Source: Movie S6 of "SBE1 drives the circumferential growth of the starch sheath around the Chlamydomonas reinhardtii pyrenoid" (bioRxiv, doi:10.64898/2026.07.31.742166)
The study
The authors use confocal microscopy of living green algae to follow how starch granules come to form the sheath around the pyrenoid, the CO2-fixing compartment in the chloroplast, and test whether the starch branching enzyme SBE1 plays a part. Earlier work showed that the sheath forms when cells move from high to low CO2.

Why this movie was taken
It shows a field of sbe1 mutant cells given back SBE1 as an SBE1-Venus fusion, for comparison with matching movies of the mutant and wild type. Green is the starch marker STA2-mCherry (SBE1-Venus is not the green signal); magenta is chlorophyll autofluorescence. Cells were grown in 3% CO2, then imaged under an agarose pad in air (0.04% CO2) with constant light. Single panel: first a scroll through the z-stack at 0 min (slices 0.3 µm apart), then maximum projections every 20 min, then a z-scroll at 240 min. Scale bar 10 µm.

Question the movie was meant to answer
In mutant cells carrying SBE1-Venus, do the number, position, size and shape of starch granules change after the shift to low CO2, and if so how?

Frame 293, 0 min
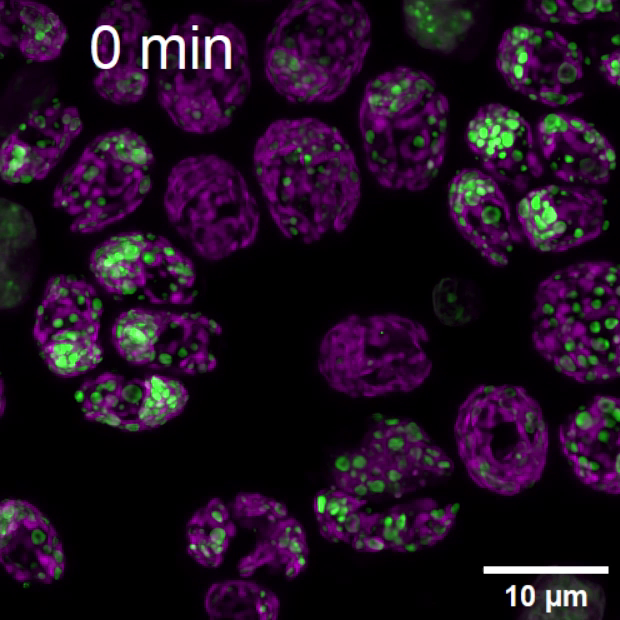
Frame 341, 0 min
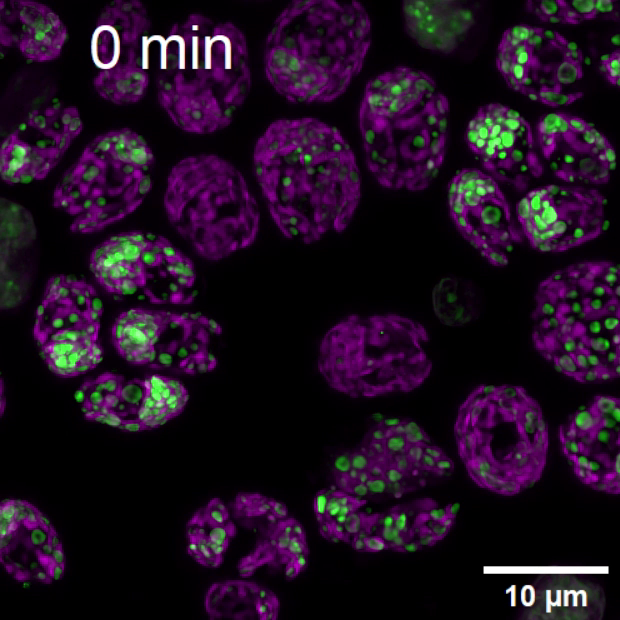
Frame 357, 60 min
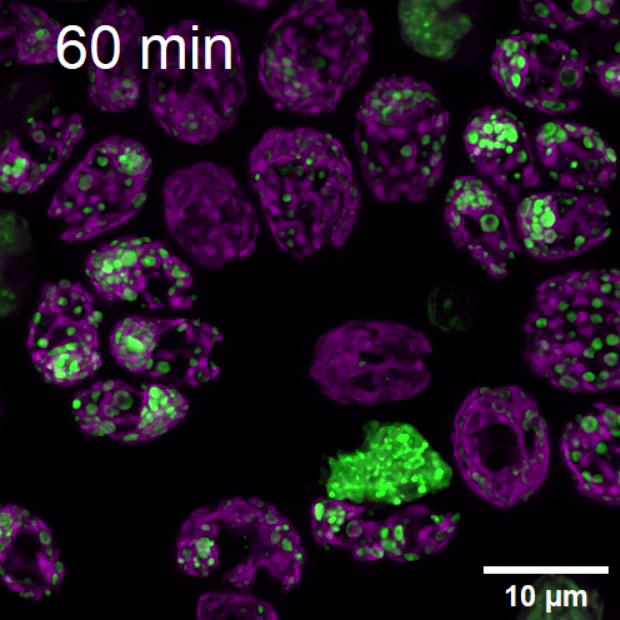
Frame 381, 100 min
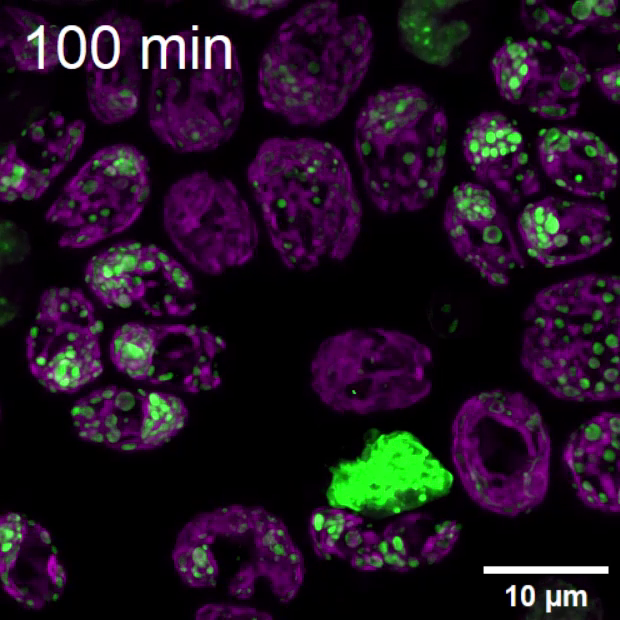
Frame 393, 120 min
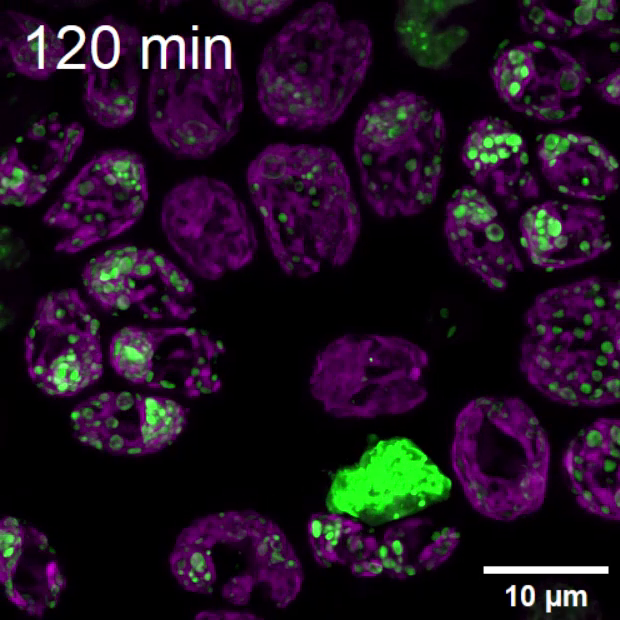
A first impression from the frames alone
Probable sister cells diverge: one keeps a rosette of separate round granules while neighbours form rims. Seen: all four begin with bright granular bases. At 240 min three have closed or nearly closed thick rims, whereas one still has a circle of distinct rounded granules. Inference: if they are sisters with similar age and starch load, starch load alone does not set the outcome. Uneven SBE1-Venus, pyrenoid inheritance (inherited whole versus newly formed), or differences in timing could. The rosette resembles the incomplete sheath described for the mutant movie, so this may be a dose effect inside one clone.

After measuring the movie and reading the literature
Starch granules hide a thin pyrenoid rim
One cell that seemed to keep a rosette of separate starch granules has a thin, uneven rim inside those granules and began with three times the starch signal of its smooth-rimmed neighbour, so this group of four gives no evidence that sister cells differ in SBE1.

The first reader saw four small starch-rich cells, three closing their rims by 240 min and one keeping a rosette of round granules, and proposed that sisters with equal starch differ in SBE1-Venus.

Three tests this needs cannot be run. Venus was not recorded in the mCherry movies, no division of the group is filmed, and intermediate times are projections. The strain is listed as clumping, so neighbours need not be sisters.

The rosette is visible in the projection, but single slices show a thin ring inside its bright granules. Rim continuity is 0.49 in that cell, 0.73 upper right, 0.48 lower right and 0.32 lower left. So 1 of 4 rims is even, 3 of 4 are not, and the rosette cell is not the least closed. Starting starch was not equal either: 876k in the rosette cell against 289k in its even-rimmed neighbour.

It would be tempting to put the difference down to starch load, and my data do not carry that. Across 14 cells, load follows rim unevenness (rho 0.64, p 0.014), but this weakens to p 0.08 when bright granules are capped and p 0.10 without the quartet, and is absent in both other fields. Load is unrelated to the weakest point of the rim (p 0.25) or its lower tenth (p 0.92). Two of four heavily loaded cells have continuity of 0.64 and 0.84. What load tracks is bright granules, not gaps.

Similar pyrenoids occur with wild-type SBE1: one beaded cell in Movie S7 (dim) and one cell in Movie S1 with discrete pieces at 480 min. Supplementary TEM shows thick granules in some wild-type pyrenoids (20 shown) and a range from plates to blocks in the rescue (17 shown). Incomplete or granular sheaths therefore do not by themselves indicate low SBE1.

My reading, about 60%, is limited to this cell: residual bright granules around a thin rim, exaggerated by projection and contrast. Why they persist is untested. Uneven SBE1 stays possible (about 15%): rescue is partial (1.78 against 2.06), this field lies between mutant and wild type, and load leaves the rims unexplained. Variation within the rescue line is already visible in Figs 4C and S4, so little is new. Imaging Venus with mCherry, as full stacks beyond 240 min, would decide it.

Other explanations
1. Uneven SBE1-Venus dose (about 15%). Needs Venus per cell; not acquired in this mode (Methods), so untestable. For: rescue is only partial (1.78 vs 2.06); S6 lies between mutant and wild type in continuity (medians 0.50, 0.65, 0.76, p<0.01; one field each); UL's 0.49 equals the mutant median; load does not explain the rims. Against: beaded or discrete granules also in 2 wild-type cells, and thick rounded granules in at least 1 of 20 wild-type TEM pyrenoids.
2. Timing or cell-cycle stage (about 15%). UL has a rim by 240 min; intermediate times are projections only, so not separable.
3. Unequal pyrenoid or plate inheritance between sisters (about 5%). Needs a filmed division; none. The strain is listed as clumping, so contact does not show sisterhood. The paper reports unequal inheritance in wild type.
4. Processing (about 5% as sole cause): Denoise.ai, deconvolution and contrast may sharpen gaps; the granules persist over time points.

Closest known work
Nearest, opened: the source preprint PMC13484568 (by DOI). Same strain, shift and time; shows variable rescue pyrenoids (Figs 4C, S4) and variable starting starch. Left as new: only that one projected rosette contains a rim in single slices, a detail of reading the movie.
PMC13167743 (SAGA1/SAGA2; opened in passages): saga2 has abnormal sheath granules early after CCM induction; a genetic delay, not variation within one strain.
PMC13086578 (KEY1; opened by search words only, a check, hits were references): from the abstract, pyrenoids dissolve and reconfigure at division; background to the inheritance rival.
PMC5693592 (single-cell Raman starch; not opened).
5 searches gave no paper on starting starch and sheath closure in single cells.

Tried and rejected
Load as the cause of gaps: not supported by continuity, 10th-percentile rim or capped CV, so the first version of this report was narrowed from 75% to 60%. 3D closure: fails its own check. Debris at (370,519) and one edge cell were removed before a check. Automatic detection missed some S6 left-cluster cells and the S7 beaded cell, measured by hand (ratio at most 0.31, but dim). Not possible: UL's rim between 0 and 240 min, sisterhood, Venus per cell.

